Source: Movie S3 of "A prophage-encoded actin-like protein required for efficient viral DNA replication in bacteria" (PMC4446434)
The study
The authors examine AlpC, an actin-like protein encoded by the cryptic prophage CGP3 in the genome of the rod-shaped bacterium Corynebacterium glutamicum. They study its biochemistry, its behaviour in living cells and its role for the phage.

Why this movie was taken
It is the mutant counterpart of a time lapse of wild-type AlpC-CFP. Live C. glutamicum cells (strain CDC022) carry a plasmid encoding AlpC with a D301A change fused to CFP; the change removes a conserved aspartic acid in the phosphate 2 motif, part of the actin-type nucleotide-binding and hydrolysis signature. The fusion is overproduced from an IPTG-inducible promoter (0.5 mM, about 1 h, BHI medium). Cyan shows where the fusion protein is; no other marker is shown. Single panel, widefield fluorescence (Zeiss AxioImager M1, 100x objective), one image every 5 s for 100 s (21 frames). No clock or scale bar is printed in the frames. The file is not labelled with its movie number; it was matched by colour, cell appearance and frame count.

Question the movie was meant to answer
How is the D301A mutant protein distributed in the cells, and does that distribution change over time?

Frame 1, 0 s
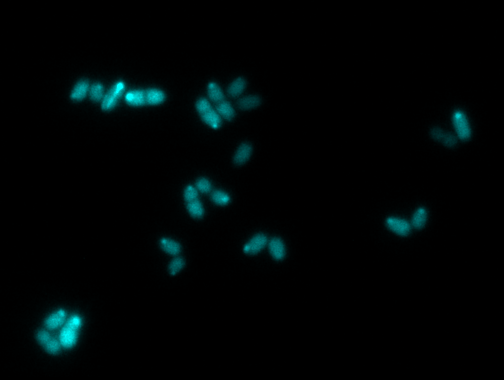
These *Corynebacterium glutamicum* cells are overproducing AlpC-D301A-CFP, a mutant form of the actin-like protein encoded by their resident prophage CGP3. Actin-family proteins generally polymerise with nucleotide bound, and hydrolysis in the filament then weakens it and lets subunits recycle. In plasmid and phage relatives such as ParM, this turnover lets filaments move or position DNA. D301 lies in the phosphate 2 motif, so losing it should disturb nucleotide handling. The cells will show whether the mutant still assembles and whether its assemblies grow, shrink or move within 100 s.

At this moment most of the fusion appears to be dispersed in the cytoplasm, filling the rods fairly evenly, while many cells also concentrate it in one compact focus at or near a pole. One cell in the row at upper left is different: it holds a streak along its long axis that ends in a bright pole, so some mutant protein can probably form an elongated, filament-like structure. The foci could be short polymers, filament bundles or polar aggregates of overproduced protein, and a still image cannot separate these. Fusion levels differ between neighbours, probably through uneven plasmid dosage or induction. Several daughters sit in V-shaped pairs, as expected after this genus's snapping division.

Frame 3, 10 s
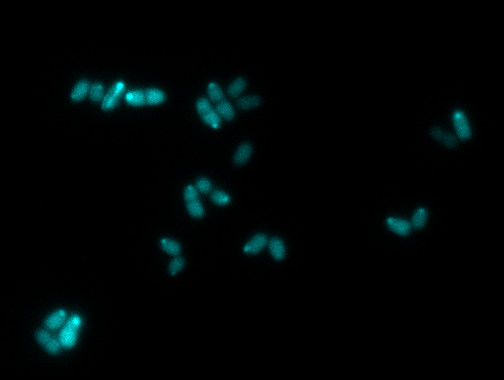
AlpC-D301A-CFP holds its arrangement over these 10 s. Each polar focus stays at the pole where it began, no new focus appears, and the cell with the lengthwise streak keeps it along the same axis, still ending in the same bright pole. Free protein of this size generally crosses a bacterium only a few micrometres long within about a second or so. A focus that persists beside a dispersed pool is therefore probably held together by assembly, aggregation or binding at the pole, rather than being a passing fluctuation. Subunits could still be swapping in and out, which steady fluorescence cannot reveal.

The interval rules out only rapid movement or collapse. Related ParM filaments would lengthen by roughly half a micrometre in this time, close to what widefield can resolve, so slow turnover remains possible. The slight dimming affects cytoplasm and foci together across cells, which fits CFP bleaching better than disassembly.

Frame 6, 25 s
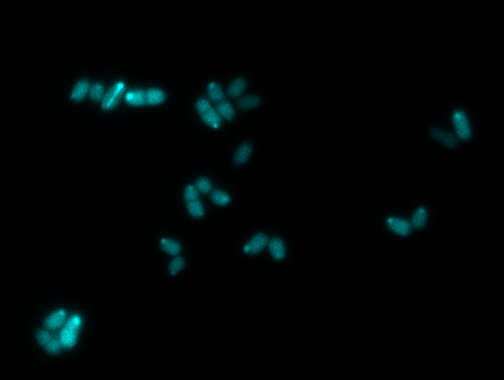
AlpC-D301A-CFP still shows no clear redistribution. The polar foci stay in place, and the one lengthwise streak remains on its axis and attached to its bright pole. Its crisper outline now is within focus flicker, so I would not call it growth. In other work, ParM filaments in cells lengthen by about 3 µm per minute and collapse faster still, so either would probably have been visible by 25 s. A streak already running most of the cell length has little room to grow, but it has not shrunk either. That fits reduced turnover in the mutant, though one cell is weak evidence and balanced subunit exchange would look the same.

In the V-shaped pairs, the foci sit at the outer ends, away from the shared division site, which are probably the old poles. Inherited aggregates crowded out by the nucleoid, or binding to a polar factor, could explain this as well as short polymers could.

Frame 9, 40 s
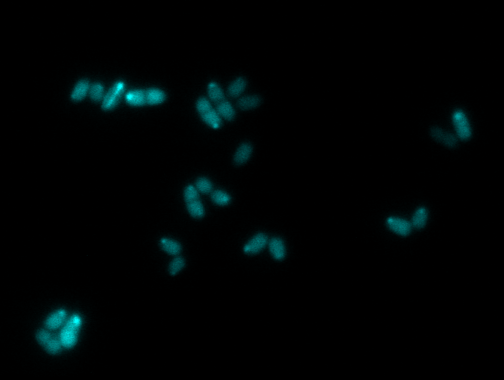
AlpC-D301A-CFP again stays where it was. The lengthwise streak is present at every time point from 25 to 40 s, so it did not collapse and regrow unseen between the sampled images; its slightly softer outline now is within focus flicker. No polar focus splits, leaves its pole or sends out a filament.

The cells without foci also add some information. The faintest cells and the lone rod still hold only dispersed fusion, and no focus has nucleated in them by 40 s. Actin-like proteins generally polymerise only above a critical concentration, and aggregation also favours high expression, so low fusion levels could explain this either way. Level is probably not the whole story, because some fairly dim cells in the V-shaped pairs do carry a focus, which may have been inherited or formed earlier. Assembly therefore seems rare on this time scale, and whatever has assembled is long-lived compared with 40 s.

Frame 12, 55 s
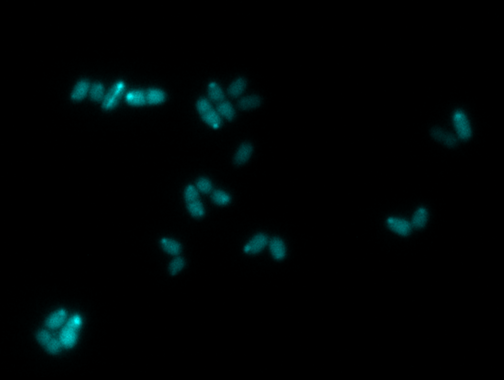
AlpC-D301A-CFP remains in the same arrangement through 55 s: the streak keeps its length, axis and bright pole, and the established foci stay at their poles. A weak spot is easiest to see now in the two-cell rod of the central cluster, at the pole opposite the rod's other faint focus. It was already slightly brighter than the surrounding cytoplasm in earlier frames, and established foci elsewhere strengthen or weaken by similar amounts, so it is probably a small focus becoming clearer rather than one newly nucleated.

The lack of wandering says something about the foci. In other bacteria, loose particles of a few hundred nanometres often shift by a noticeable fraction of a cell within a minute, although the crowded cytoplasm can nearly freeze larger ones. These foci are therefore probably confined, either tethered at the pole or trapped between the pole and the nucleoid. Confinement does not distinguish polymer from aggregate. The streak is the better evidence for a filament, and its persistence still fits slow turnover in this mutant.

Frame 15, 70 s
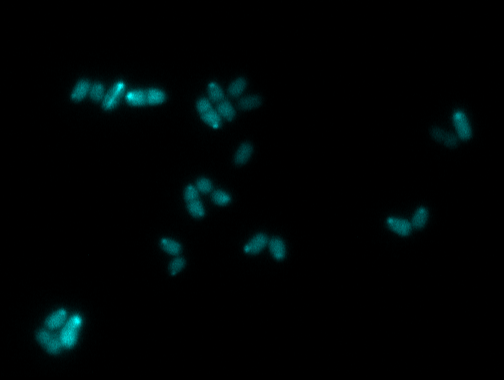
AlpC-D301A-CFP stays put through 70 s: the lengthwise streak is present in every frame with the same span and bright pole, and the established foci neither leave their poles nor extend. The weak spot at the pole of the central two-cell rod flickers at 65 s but is back at 70 s, as clear as at 55 s, so it behaves as a small persistent focus. The dimmer daughter of the smallest V-shaped pair also keeps a weak focus at its outer pole, much as it did at the start.

In ParM and AlfA, changing the equivalent catalytic residue leaves filaments that form but no longer turn over (PMC5539076), as expected if blocked hydrolysis prevents disassembly. The streak fits that picture. Other relatives behave differently: the pSK41 ParM mutant stays dispersed, perhaps because it no longer binds nucleotide, and an ATPase-deficient Alp7A forms filaments only when greatly overproduced (PMC4911067). Most cells here, with dispersed protein and at most polar foci, look closer to these cases, so D301A may also hinder nucleotide binding or assembly itself. Only nucleotide-binding and polymerisation measurements could separate these effects.

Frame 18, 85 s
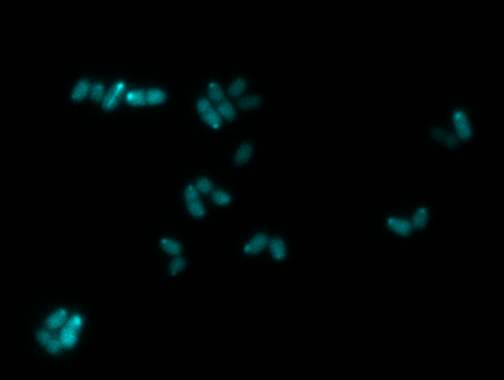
AlpC-D301A-CFP shows no redistribution between 70 and 85 s. The lengthwise streak keeps its axis and span and stays joined to its bright pole, and the established foci neither move nor extend.

Two weak foci also hold their places throughout this interval: the one at the outer pole of the dimmer daughter in the smallest V-shaped pair, and the one at the end of the central two-cell rod. Neither is newly nucleated, because the first was as distinct at 0 s and the second was already faintly present then. Both daughters of the V-pair therefore hold concentrated protein at their probable old poles, in unequal amounts. This suggests that focus size varies continuously, and that some cells without a visible focus may hold assemblies too small or too far out of focus to detect.

Any protein exchange between foci and cytoplasm must be nearly balanced, or very slow; photobleaching recovery would be needed to tell which.

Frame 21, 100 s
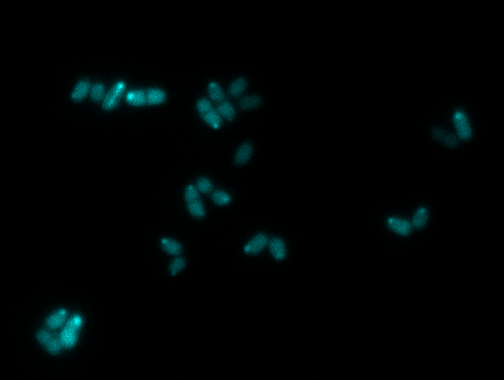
AlpC-D301A-CFP ends the movie arranged as it began. Between 85 and 100 s the lengthwise streak keeps its axis, span and bright pole, and the established foci stay put. The focus at the outer pole of the single short rod in the central cluster looks slightly more distinct, but it was there at 0 s and about as strong then, so this is focus flicker and not new assembly.

Over 100 s a filament growing at ParM-like rates would have covered about 5 µm, more than one of these cells' lengths, and a collapsing one would have vanished. Large-scale remodelling of that kind is therefore absent here. Overproduced wild-type AlpC makes long, curved filaments in cells (PMC5539076), whereas here one straight streak is the only probable filament and the rest is dispersed or in static foci. Purified AlpC-D301A, which is catalytically inactive, forms no oligomers with ATP (PMC5539076). Poor assembly therefore probably explains most cells, while overproduction may let a rare polymer form that blocked hydrolysis then keeps stable. Whether the foci are short polymers or aggregates remains open.

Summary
AlpC is an actin-like protein. Relatives such as ParM polymerise with nucleotide bound, and hydrolysis then lets the filaments disassemble, so they can move or position DNA. The D301A change disturbs this cycle: the purified mutant is catalytically inactive and forms no oligomers with ATP (PMC5539076). Here most AlpC-D301A-CFP stays dispersed through the cytoplasm, and many cells also hold a compact polar focus. One cell in the row contains a lengthwise streak ending in a bright pole, probably a filament or bundle.

From 0 to 100 s these structures persist: the established foci neither leave their poles nor extend, and the streak keeps its axis and span. Its sharpness varies, and weak foci become somewhat clearer or fainter in both directions, which fits focus flicker. The weak focus in the dimmer daughter of the smallest V-pair was already visible at 0 s. The one at the end of the central two-cell rod was faint at first, clearer from about 55 s and still there at 100 s. Dimming of cytoplasm and foci together, by roughly a fifth to a quarter, probably reflects bleaching. The mutant protein still concentrates in foci and one probable filament, but without visible large-scale remodelling.

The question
The movie answers the question clearly for large-scale distribution and partly for dynamics. AlpC-D301A-CFP is mainly dispersed, with polar foci in many cells and a streak in one. The arrangement is essentially the same throughout, and sampling every 5 s makes an unseen collapse and regrowth of the streak unlikely. Growth or shrinkage at ParM-like rates would probably have been visible. Balanced subunit exchange, changes below the resolution limit and slower remodelling remain possible.

In the companion time lapse of what is evidently wild-type AlpC-CFP, many cells carry curved filaments along their edges as well as foci, so the mutant's shortage of filaments is clear. The comparison of dynamics is weaker: the largest change in that movie strikes all cells at once and largely reverses, which looks like a focus jump. Neither movie shows whether the mutant foci are polymers or aggregates.

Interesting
First, foci in the V-shaped pairs favour the outer, probably old, poles. Inherited aggregates, nucleoid exclusion or a polar binding partner could explain this. I am fairly sure of the position but unsure of the cause. Following cells through divisions with nucleoid and DivIVA markers would test it.

Second, the paired cells often carry unequal foci; in the two-cell rod of the row, one half has a strong focus and the other none obvious. Assembled protein may be inherited unevenly, or one assembly may deplete subunits needed for another. I am moderately sure of the asymmetry, though focal depth contributes. Z-stacks and lineage tracking would help.

Third, the streak occurs in only one visible cell, while some brighter cells have just foci. Because the purified mutant does not oligomerise with ATP, filament formation may need overproduction plus a rare nucleation event or another cellular factor. Overproduction likewise lets an ATPase-deficient Alp7A form filaments (PMC4911067). Confidence is low with one example. Graded IPTG with filament counts, electron cryotomography and photobleaching recovery would test this and distinguish polymer from aggregate.

